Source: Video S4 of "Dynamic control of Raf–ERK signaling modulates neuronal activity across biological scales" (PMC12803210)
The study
The authors built opto-miniRaf, a blue-light-switched activator of the kinase ERK delivered by AAV, and use it with calcium imaging to ask whether ERK affects ongoing neuronal activity.

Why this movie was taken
It is one of paired before/after recordings of spontaneous activity. Rat cortical neurons, cultured 13 days, carry opto-miniRaf and the calcium sensor jRCaMP1a (red, brighter when calcium rises). If S4, they have had 2 µM PD098059, a MEK inhibitor that blocks ERK activation, for 5 min; if S5, it is the untreated baseline before 1 µM K252a, a Trk receptor inhibitor. Neither has blue-light stimulation. Single panel, widefield epifluorescence, 10× objective. The methods give 4 frames per second; the printed clock runs from 00:00 to 12:27, apparently min:s, which does not obviously match that rate. Scale bar 100 µm.

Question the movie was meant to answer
What spontaneous calcium activity do the neurons show in this condition, and how is it distributed across cells and over time?

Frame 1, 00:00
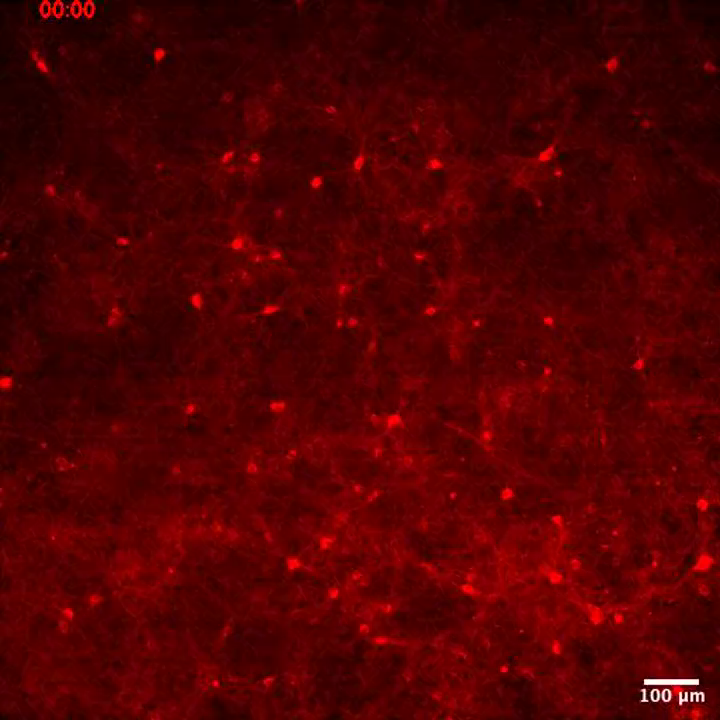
This is a living network of rat cortical neurons, 13 days in culture, an age at which such cultures usually have working excitatory and inhibitory synapses and fire spontaneously, often in bursts shared across the network. When a neuron fires, voltage-gated channels and NMDA receptors admit calcium; jRCaMP1a binds it and brightens, then dims over a second or so as pumps and exchangers clear it. The signal therefore reports spiking indirectly and smooths over single spikes. The same cells fill the recording made after K252a, so this is very probably that pair's untreated baseline. Excitation for a red sensor should also largely spare the blue-light-sensitive opto-miniRaf, so ERK activity here probably depends on the cells' own Trk–Ras–Raf–MEK signalling. The recording asks how much the neurons fire in that condition, and whether together or independently.

At this moment, several dozen neuronal cell bodies stand out, scattered through a dim mesh of neurites, and a few show their proximal dendrites. The somata differ widely in brightness, but one frame cannot tell a firing cell from one that simply expresses more sensor or lies in better focus. The brightest, including a large neuron at mid-culture, already reach the top of the display range, so calcium rises in them could go unseen. The diffuse haze is probably neurites plus out-of-focus light. No activity can be assigned yet; repeated rises and falls in the same cells will be the evidence.

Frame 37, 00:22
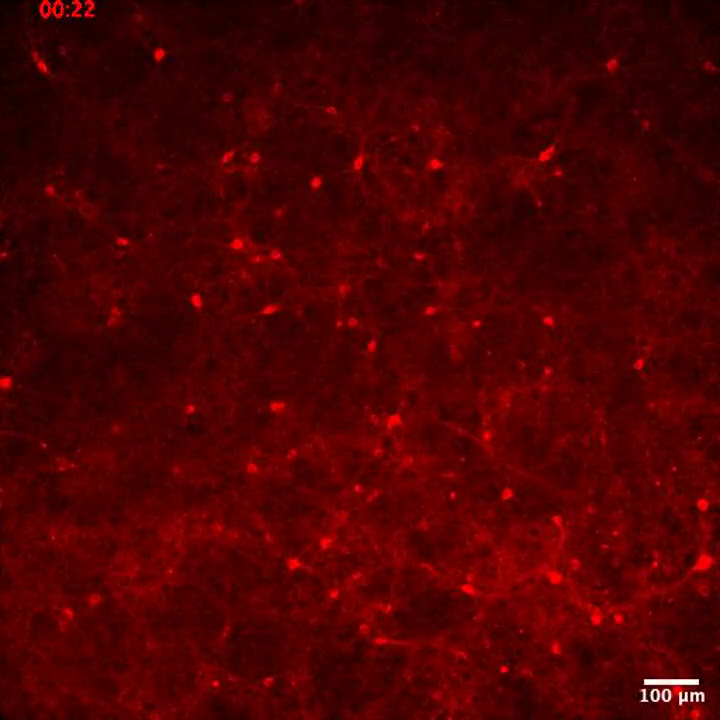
The network fires sparsely over these 22 seconds, with no culture-wide burst. Most somata hold nearly constant brightness, so their standing differences probably reflect sensor expression, focus and resting calcium more than firing. The very brightest cells are at the display ceiling, so their steadiness says little.

One neuron near the centre of the culture is the clearest exception. Barely above the neurite haze at the start, its soma roughly doubles its contrast at 00:03, sinks back, rises again at about 00:12 and then stays raised, with fluctuations, from about 00:16 to 00:22. That fits separate bouts of spiking, each admitting calcium faster than pumps and exchangers clear it. At 00:03 a few other somata and the haze brighten slightly with it, but its later bouts are not matched by its neighbours. Its own excitability, or input the others do not receive, probably drives them.

The haze dims slightly over the interval. This could be calcium falling after earlier activity, but bleaching could do the same. Weak or brief spiking in the steady cells may also fall below what jRCaMP1a reports here.

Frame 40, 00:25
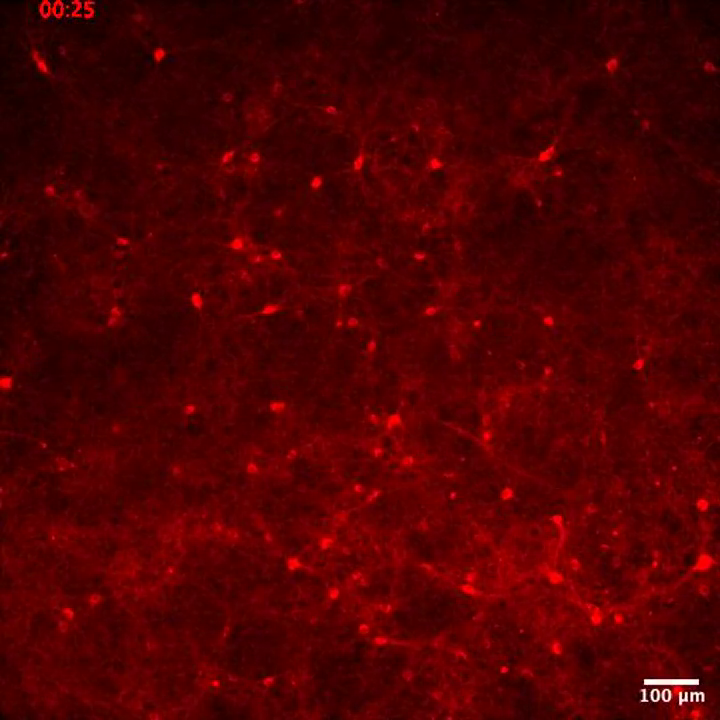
A small group of neurons now becomes active at nearly the same time, the first sign of coordinated firing here. Three somata beside the large, steady neuron at mid-culture brighten, as do one farther toward the upper culture and a few lower down, including a small soma that emerges next to a brighter neighbour. Most of the rise falls between 00:24 and 00:25, as expected when spikes open voltage-gated calcium channels.

Because these cells are spread over several hundred micrometres, shared synaptic input probably links them, though one near-coincidence could be chance. Most other somata stay steady, so this is a partial recruitment and not a network burst. Inhibition or weak coupling may limit its spread.

In the lower culture, one neuron's soma and the curved process below it also brighten, consistent with calcium entering dendrites, through back-propagating spikes or synaptic NMDA receptors. The intermittently active central neuron fades meanwhile, so its bout appears separate from this one.

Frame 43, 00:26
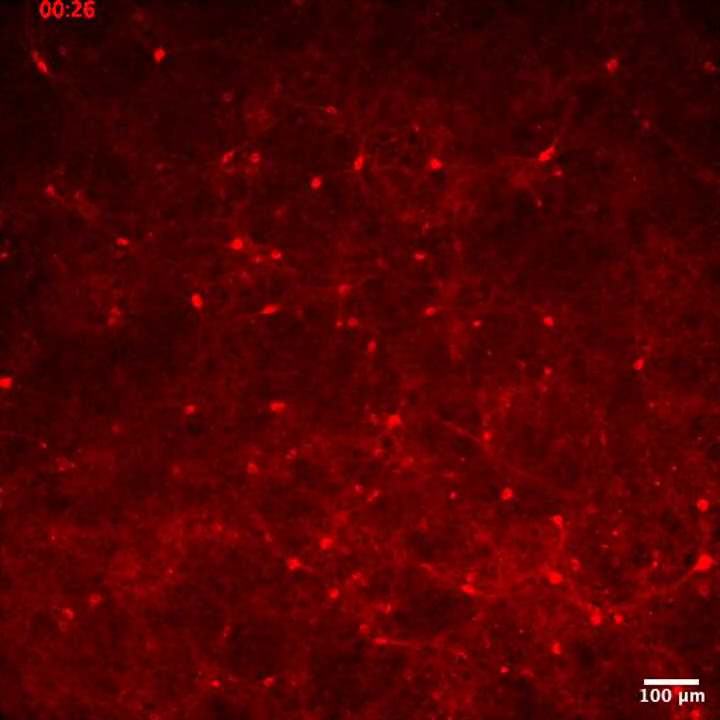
Most of the neurons recruited a moment ago are now relaxing together. The three somata beside the large mid-culture neuron dim sharply, as does the one farther toward the upper culture. Their firing has probably stopped or slowed, so pumps and exchangers now outpace calcium entry and jRCaMP1a releases its calcium. Because most other, unsaturated somata barely change, a focus shift or bleaching is unlikely, and the near-shared rise and fall strengthens the case for a brief common synaptic drive.

No further group of cells joins, so the event ends without growing into a network burst. Inhibition, synaptic depression or simply too few connected cells could explain that. Not every member recovers at once. An oval soma in the lower-middle culture and the small soma beside its brighter neighbour remain well above their starting level. The lower-culture neuron with the curved process also stays raised in its soma while the process itself falls back. Calcium usually clears faster from a thin process, with its larger surface relative to volume, than from a soma, and some firing may continue.

The fall takes about one second on the printed clock, but the uncertain time base and the sensor's own unbinding limit what this says about calcium clearance.

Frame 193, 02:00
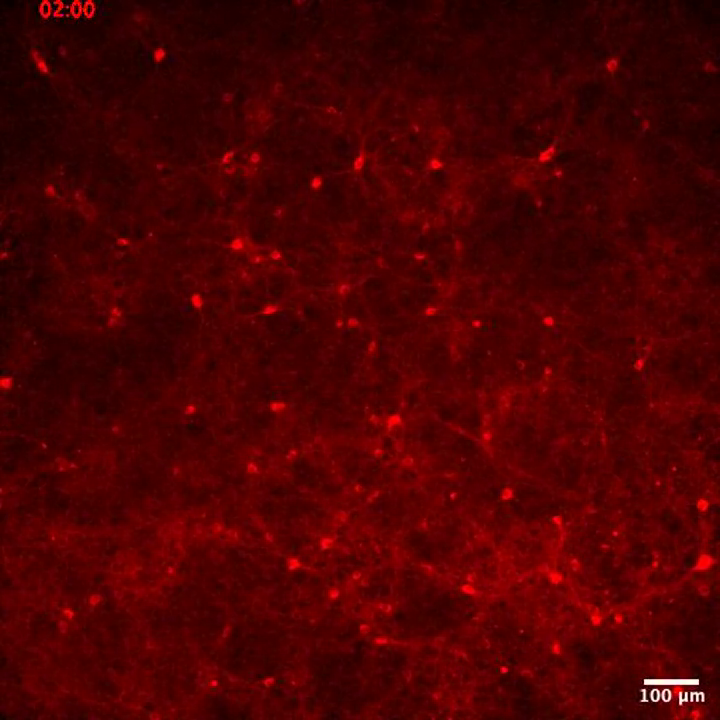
The network produces a culture-wide burst in this interval, after a smaller shared event. At 00:42 about two dozen somata and neurite patches across the culture brighten together for about a second, most of them in the lower half. At 01:27 the burst is much stronger. Around forty of some 250 measured somata and neurite patches rise within one second, over more than a millimetre, and the neurite mesh lights up in patches through both the upper and lower culture. The mesh brightens by about 8 percent, against 4 percent in the emptiest areas. That unevenness, with many somata rising well above their surroundings, points to calcium entering firing cells and their processes rather than a change in excitation light alone. Recurrent glutamatergic excitation through AMPA and NMDA receptors drives such bursts in other rat cortical cultures [PMC6742722] and probably does here.

The signal falls by more than half by the next second and is largely gone in about four. This matches jRCaMP1a's slow release of calcium, with a half-decay near 0.64 seconds in mouse cortex [PMC4846379], and suits the printed clock better than 4 frames per second.

Between the two events, single cells still flicker. The central neuron brightens separately at about 00:36, 00:50 and 01:02–01:12, but takes no clear part in the burst, so it is probably driven differently. The haze also dims slowly, probably through bleaching.

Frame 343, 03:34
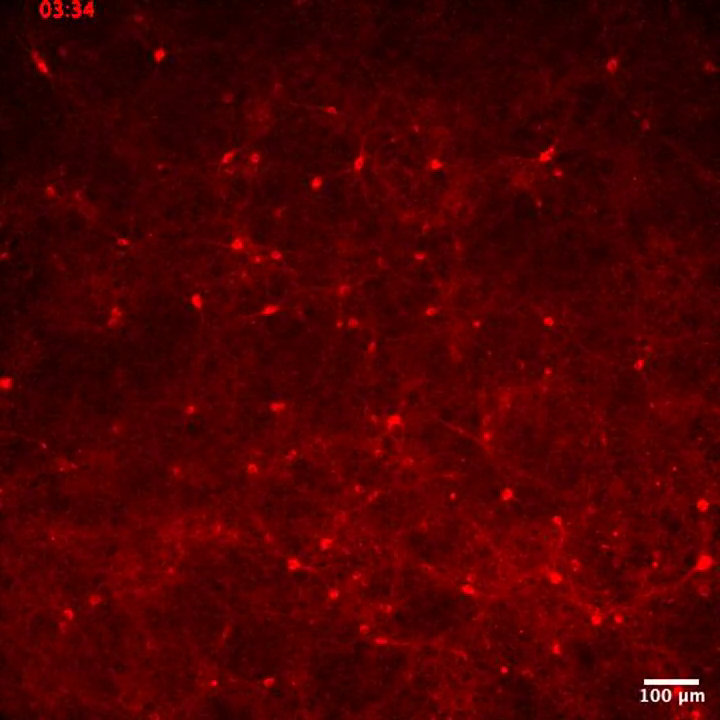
The network fires together repeatedly in this interval, in brief shared events separated by returns toward rest. The first builds over about a second at 02:11–02:12, when recruitment grows from about twenty to nearly forty measured somata and neurite patches across the culture. Similar events follow at 02:32, 02:58 and 03:25, each recruiting about thirty and fading by more than half in a second or so. At 02:32 and 02:58 the neurite mesh brightens in patches around the responding cells, consistent with calcium entering axons and dendrites as well as somata. The rise at 03:25 is spread more evenly, so a small change in excitation may add to it.

The spacing of about 20 to 27 seconds suggests that the network must recover before it can ignite again, probably through recovery of depleted synapses and of slow potassium currents, although neither is measured here. Many members return from one event to the next, including somata beside the large mid-culture neuron, a small soma left of centre and several along the lower culture.

Most other somata stay near rest each time, so recruitment is broad but incomplete. The central neuron keeps brightening at other moments, such as 02:35, 02:51 and 03:08. The haze dims slowly underneath, which fits bleaching.

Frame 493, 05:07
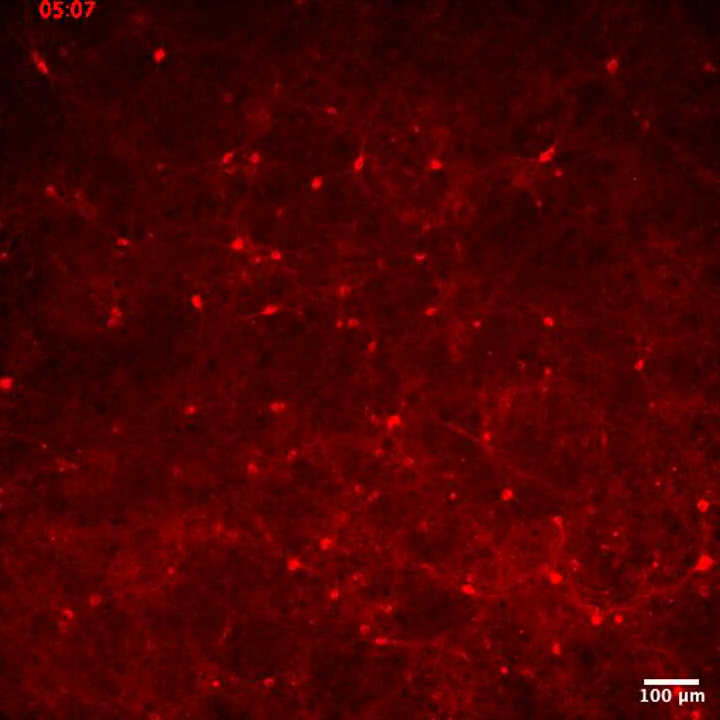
The network keeps firing in shared events, but they are smaller and more variable than those of the previous interval. After a quieter stretch, about fourteen somata and neurite patches rise at 04:25, about twenty at 04:47, eighteen at 04:56 and fifteen at 05:05. The neurite mesh brightens only weakly in the first three, so fewer cells are probably being drawn in. The 05:05 rise is mixed with a general brightening that excitation light could explain.

The membership shifts from one event to the next. At 04:47 most responding cells lie in the lower culture. The small soma beside its brighter neighbour responds strongly, and the lower-culture neuron's curved process also gains signal, as both did at 00:25. At 04:25 and 04:56 more responders lie in the upper culture. Activity may therefore start in different places and spread only partway, limited by inhibition or by synapses still recovering.

The central neuron goes on brightening briefly about every ten seconds early in the interval, mostly apart from the group. Many somata, including the clipped bright ones, show no resolvable change, which may mean silence or spiking the sensor and display do not reveal.

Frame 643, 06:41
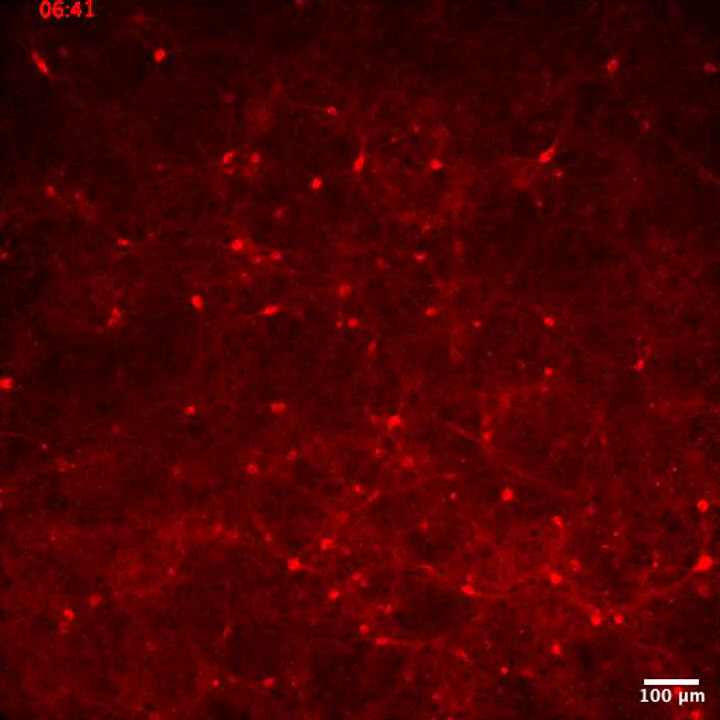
The network enters a quieter phase, without an event as broad as those between 02:12 and 03:25. About a dozen somata rise at 05:11, and similarly small groups at 05:41 and 05:51, near the number that independent firing could bring together by chance. At 06:41 a clearer joint rise appears: about fifteen somata and neurite patches in the upper and lower culture brighten for about a second, while the neurite mesh changes little. This looks like a small recruitment of the connected cells rather than a network burst.

The drive behind shared events seems weaker or less often successful here. Stronger inhibition or depressed synapses could cause that, but so could ordinary variability in when such a network ignites. The central neuron remains active on its own, with several separate rises at 05:31–05:46 and a cluster at 06:21–06:30. Its continued activity shows that fewer group events do not mean a silent culture.

The somata also keep their shapes and positions, and none shows a sustained calcium rise that would suggest overload. Lower group activity therefore occurs in an intact network.

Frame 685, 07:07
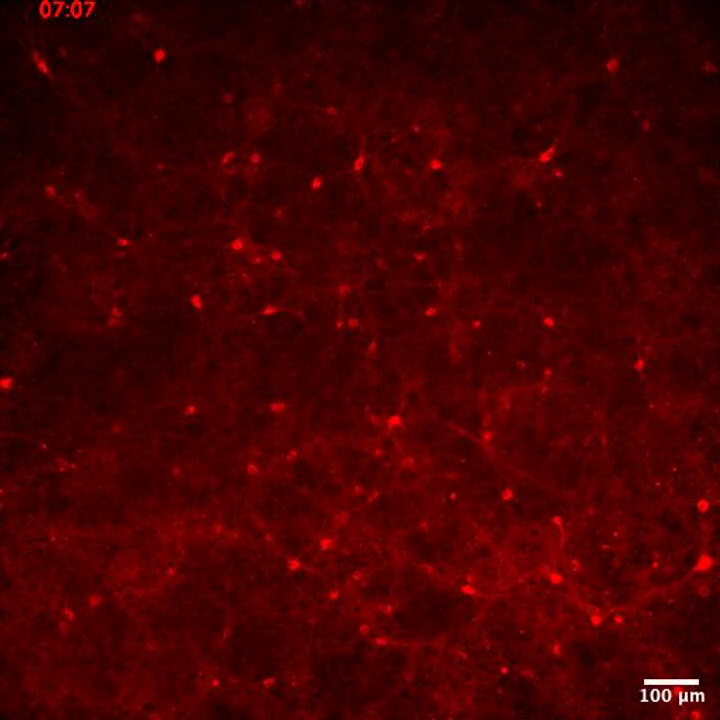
The network relaxes after the small joint event at 06:41, with no broad event before 07:07. The round soma below the large mid-culture neuron, already bright just before 06:41, falls by about a quarter within two seconds, and the round soma near the lower-left edge and the distant upper-culture member also dim. Their spiking has probably stopped, so pumps and exchangers clear the calcium. A small soma just above and left of the large neuron then stays brighter from 06:43 to 06:48 and drops by 06:50, which fits its own short bout of firing.

Elsewhere only a few cells brighten at any moment, for instance around 06:57, when the central neuron also fires. Calcium entry and clearance therefore look balanced in most cells.

By 07:07 many structures look slightly dimmer together, including the haze. The whole field falls a few percent at this point, so weaker excitation explains a scattered loss of contrast better than many cells lowering their calcium at once. It should not be read as cells shutting down.

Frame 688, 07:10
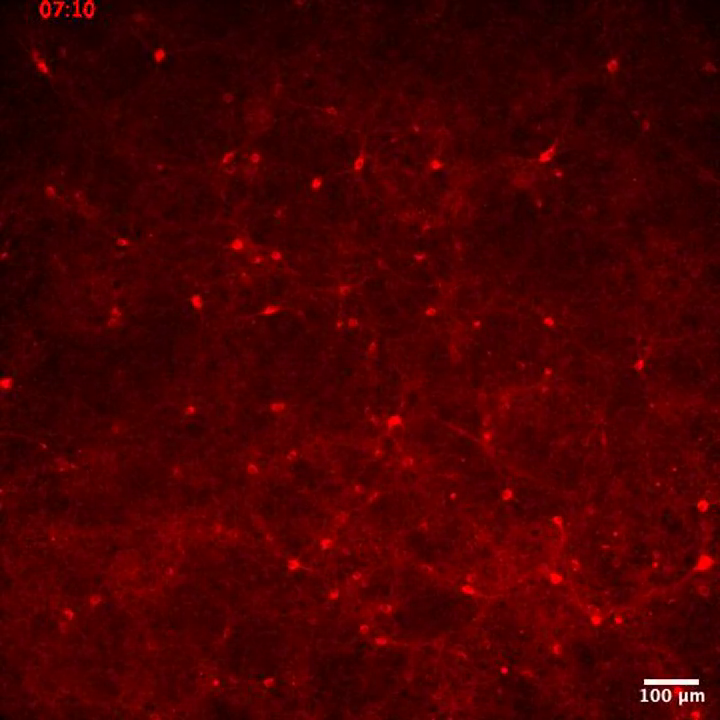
The network shows no shared firing event over these three seconds: most somata hold their jRCaMP1a signal, so calcium entry and clearance still look balanced. At this finer spacing, a partial recruitment as strong as the one at 00:25 would probably have shown, although weak or single spikes could still go unreported.

One exception is the upper-culture soma that joined the 00:25 event, which brightens by about a quarter at 07:08 and falls back by 07:10. A brief bout of its own firing would do this, so a member of the recurring group can apparently fire without recruiting the rest.

The field as a whole regains a few percent of brightness, and the round soma near the lower-left edge becomes clearer by 07:10. Spiking could raise its calcium this fast, but it recovers together with the haze, so restored excitation or a slight focus change is as likely. The lower-culture neuron's curved process stays level.

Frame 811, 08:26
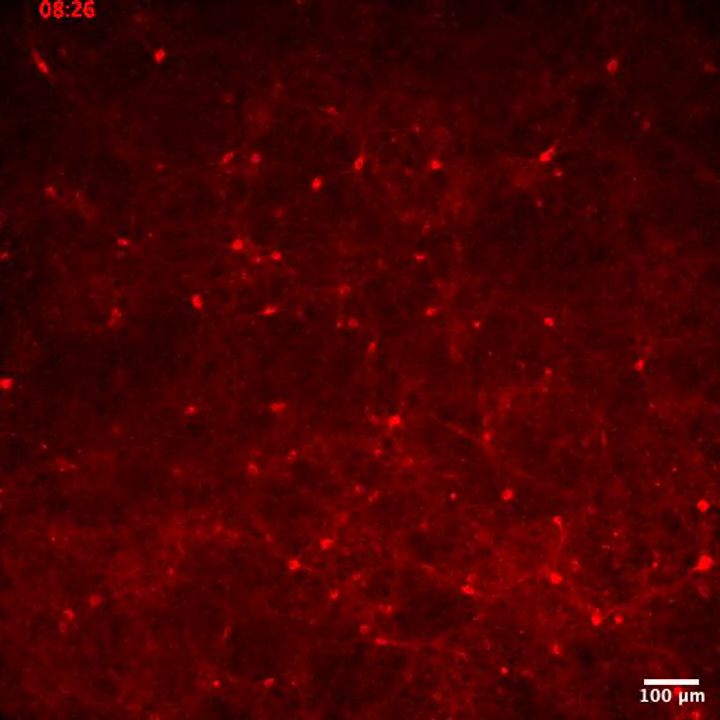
The network resumes shared firing, with three distinct events in these 76 seconds. At 07:28 about twenty somata and neurite patches brighten together, with a clear patchy rise in the lower-culture mesh. At 08:05 a similar number respond, and only five seconds later, at 08:10, about twenty-five do. Each fades by more than half within about a second, as expected when firing stops and pumps and exchangers clear the calcium.

The close pair at 08:05 and 08:10 shows that a shared event does not always silence the network for long. The second may reuse residual excitation or start among cells that the first did not exhaust. A neurite-rich spot beside the lower-right pair of somata is especially bright at both 07:28 and 08:10, probably because many active processes run through it. The lower-culture neuron's curved process also gains signal at these times, consistent with calcium entering a dendrite, though the change is small.

Most somata still show no resolvable rise. The central neuron brightens at other moments, including 07:13, 07:20 and 08:00, so its firing remains largely separate from the group.

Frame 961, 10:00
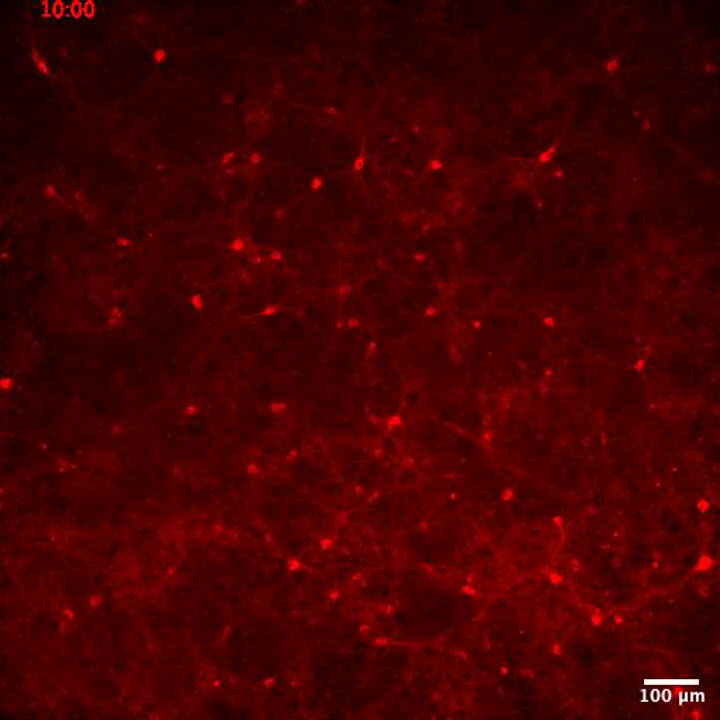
The network is quiet for much of this interval but is recruited twice. At 09:18 about sixteen somata and neurite patches brighten together. At 09:52 a broader event recruits about thirty, from the upper culture to the lower edge. The round soma below the large mid-culture neuron is among the strongest, with the small soma left of centre, the oval soma and several lower-culture cells. Their typical contrast rises by about 30 percent and then falls by more than half in about a second, so spiking was probably brief and calcium cleared quickly. The neurite mesh rises only about 3 percent, less than at 01:27, suggesting that fewer processes fired or that they fired less.

Several of these cells also took part in earlier events, which supports recurring recruitment of a connected group by shared excitation. The central neuron fires separately, for example at 08:35, 09:32 and 09:45.

The neurite mesh has lost about a seventh of its brightness since the start, in a smooth decline shared by the whole field. Sensor bleaching is more likely than many cells lowering their calcium in parallel. Dim cells will therefore report weak spiking less well as the recording continues.

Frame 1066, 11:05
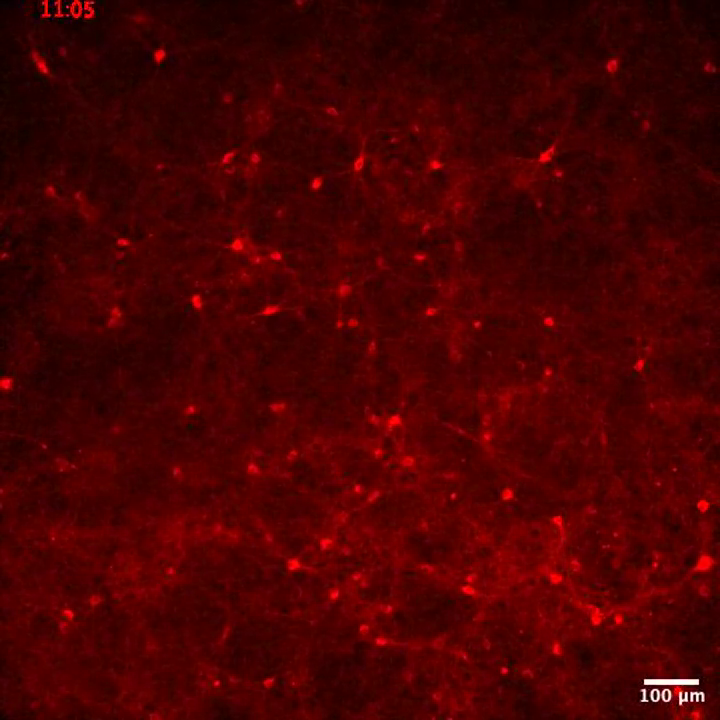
The network becomes more active, with shared calcium rises coming in quick succession. After small joint rises near 10:10 and 10:26, about twenty-seven somata and neurite patches brighten at 10:32, with the mesh glowing across the culture. This falls back within about a second. Even the emptiest areas brighten by nearly 6 percent, so stronger excitation or out-of-focus light adds to it, but the patchy rise of somata and mesh above that level indicates real firing.

From 10:58 the events run close together: about fifteen regions rise at 10:58, then twenty-three at 11:01 and twenty-two at 11:05. At 11:05 the round soma below the large mid-culture neuron, a soma farther toward the upper culture and a small one left of centre stand out. The first two belong to the group seen at 00:25, and many others have joined in between, which fits a connected subset repeatedly recruited by shared synaptic input.

Spacing of three to four seconds is much shorter than the 20 seconds or more between events around 02:12 to 03:25. Excitability may be higher for the moment, or one burst may be breaking into several waves. The central neuron brightens at 10:23, 10:28 and 10:38 instead, again mostly apart from the group.

